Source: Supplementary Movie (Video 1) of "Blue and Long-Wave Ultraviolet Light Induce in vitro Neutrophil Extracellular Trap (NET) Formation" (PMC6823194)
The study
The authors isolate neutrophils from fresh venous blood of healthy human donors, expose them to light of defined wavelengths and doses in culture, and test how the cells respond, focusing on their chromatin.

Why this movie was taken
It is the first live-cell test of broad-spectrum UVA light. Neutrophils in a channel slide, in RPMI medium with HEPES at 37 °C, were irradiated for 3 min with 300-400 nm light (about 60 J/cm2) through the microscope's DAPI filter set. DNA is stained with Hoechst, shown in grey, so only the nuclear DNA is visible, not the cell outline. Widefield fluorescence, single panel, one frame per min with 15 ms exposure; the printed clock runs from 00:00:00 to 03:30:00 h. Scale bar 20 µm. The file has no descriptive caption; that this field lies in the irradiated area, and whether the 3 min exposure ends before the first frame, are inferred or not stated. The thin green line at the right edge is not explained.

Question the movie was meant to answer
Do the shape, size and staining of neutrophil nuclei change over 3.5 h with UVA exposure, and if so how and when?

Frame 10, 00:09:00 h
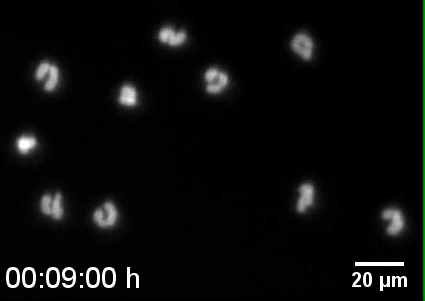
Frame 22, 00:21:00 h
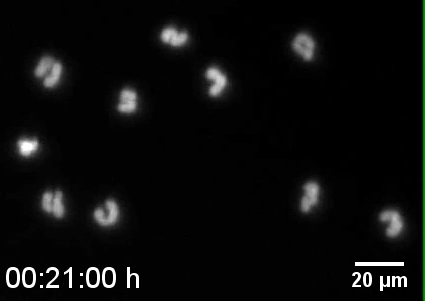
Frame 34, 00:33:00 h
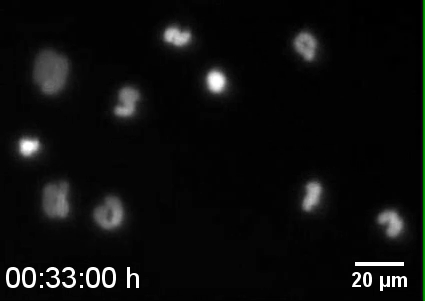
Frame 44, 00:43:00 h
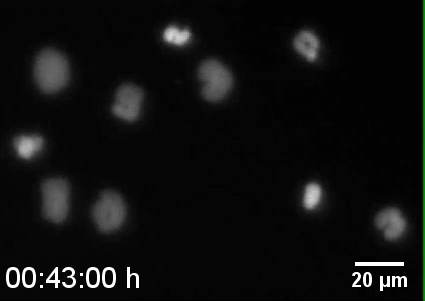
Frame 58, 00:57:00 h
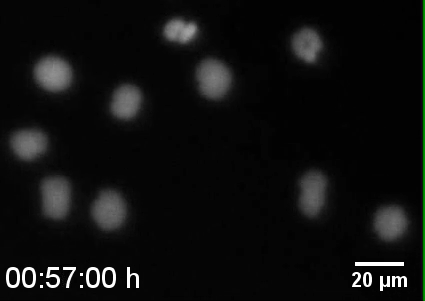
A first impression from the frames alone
Nuclei compact into a bright body, then spring open and decondense. Frames: the central nucleus goes from open chevron to a very bright sphere about 8 µm wide by frame 31-34. It opens to a dimmer bean within one minute (frames 35-36) and keeps swelling. The rod-shaped nucleus shortens and brightens less strongly, then opens just as abruptly around frame 47. Knowledge: apoptotic pyknosis normally does not reverse, and NETosis is usually described as steady decondensation. Inference: a contractile or folding constraint may load the nucleus and then fail, so the one-minute opening would be mechanical release followed by slower chromatin swelling. Not every nucleus shows this stage; the upper-left one simply loosened.

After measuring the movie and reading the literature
Two of ten neutrophil nuclei suddenly swell open
After UVA exposure, two of ten human neutrophil nuclei in one field shortened and brightened and then began to open and swell abruptly within about a minute, while the other eight swelled gradually; what caused the sudden opening was not tested.

What cannot be shown comes first. The movie has a DNA stain only, one focal plane and one field. True volume, a contractile force and a failing restraint were not tested, and no other movie exists. The nearest test in the source, ROCK inhibition, leaves light-induced NETosis unchanged at the endpoint, which argues against ROCK-driven contraction being needed for the outcome.

What is seen is real in two of ten nuclei. The central nucleus closes from chevron to bean to a bright near-sphere, losing 31% of projected area, and doubles its area between frames 35 and 36 (51 to 106 µm²). The rod shortens from 13 to 10 µm and brightens, with an area dip no deeper than its early value, then grows x1.38 and x1.24 in successive minutes. The other eight never exceed x1.13 per minute during primary swelling, frames 6-67. Half-swelling takes 1.4 and 2.6 minutes against 6-20. Neighbours change only a few per cent in the same steps, up to 10% in nuclei already swelling, so a focus jump does not explain it.

Compaction need not mean condensation. If the display is near linear, DNA signal is nearly conserved, and a crude volume proxy is flat while bean becomes sphere, from frame 28. Before that the proxy falls, where the open ring shape makes it unreliable, so real shrinkage is not excluded. Folding, rounding and stacking can account for much of the brightness.

Opening is more than unfolding in the central nucleus: its outline returns to that of seven minutes earlier, at nearly twice the area. The same control in gradual nuclei shows weaker returns, up to 0.079 in overlap against 0.144 and 0.101, so outline memory supports folding but is not unique to these two.

The best reading is a folded or rounded nucleus whose swelling-ready chromatin is abruptly freed (about 45%). The close rival is that the envelope simply failed while two nuclei were in a compact pose (about 35%). A third nucleus, compact and saturated from the start, opened slowly, so compactness is not sufficient.

Published work already gives most of the logic: constant nuclear area, then entropic swelling with lamin B1 tearing, and actin arrest with rounding just before decondensation. Whether actomyosin force tears the lamina was still called unclear. A key live-imaging paper was closed to me. The source text and Figs 1 and 3 do not report this stage. What remains is a small new case: step-like onset in 2 of 10 cells, cause unknown.

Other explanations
1. Abrupt envelope/lamina failure and swelling that caught two nuclei in a compact pose, with no stored load: about 35%. For: some nuclei are compact at time zero; one compact nucleus opened slowly; earlier-outline return also occurs without compaction. Against: in both cells shortening runs up to the opening minute, but n = 2.
2. Tilt or stacking along the viewing axis: about 10% as a full account, likely a contributor to brightening. For: signal nearly conserved. Against: cannot double the footprint over the earlier flat outline; the short axis widened (central 6.6 to 7.5, rod 6.5 to 7.2 µm).
3. True chromatin condensation that reverses: about 8%. For: brightness +47%; projected area -31%; volume proxy falls before f28; UV can give mixed apoptosis/NETosis (PMC5919968). Against: proxy flat f28-35; pan-caspase inhibitor has no effect on the endpoint.
4. Focus, saturation or display artefact: about 2%. Neighbours do not jump by a comparable amount.

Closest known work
Nearest opened: PMC6138659 (Neubert 2018, same group, passages): chromatin area constant in P1, then swelling to fill the cell 'within a few minutes'; lamin B1 tears around onset; entropic pressure. Same: release-and-swell logic. Left as new: in 2 of 10 UVA cells, shortening/brightening just before swelling, and a first-minute step (x2.05, x1.38).
PMC4471680 (Metzler 2014, opened): rounding and abrupt actin arrest just before decondensation with C. albicans; nuclear area not measured in the passages read.
PMC8899566 (opened): calls it 'still unclear' whether actomyosin force tears the lamina.
PMC7502743 (opened): actin disassembly precedes the other NETosis events.
PMC5919968 (opened by passages): UV apoptosis plus NETosis; no reversible compaction found.
PMC5423591, PMC10418979, PMC5496738, PMC6817590 (opened by keyword): none found in the returned passages.
Not open: PMC7132277 and PMC8499668; a description there cannot be excluded.

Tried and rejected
Rejected: focus jump or splice (neighbours change x0.97-1.13 in the steps checked); pure tilt (doubled footprint); a compaction stage common to all cells (no clear pre-swelling contraction in the other eight; minima near f6-7 follow the early frame shift).
Weakened: outline memory as a special feature, since gradual nuclei show gains up to 0.079; volume constancy, which holds only from f28 in the central nucleus; early/late growth ratio, which is a continuum.
Display: if the display gamma were 1.5-2.2, the summed signal would not be conserved (up to 1.5-fold), so conservation depends on a near-linear display, which is assumed.
Correction: an earlier draft said no other nucleus changes at these frames; five already swelling nuclei grow 4-10% at f35-36.

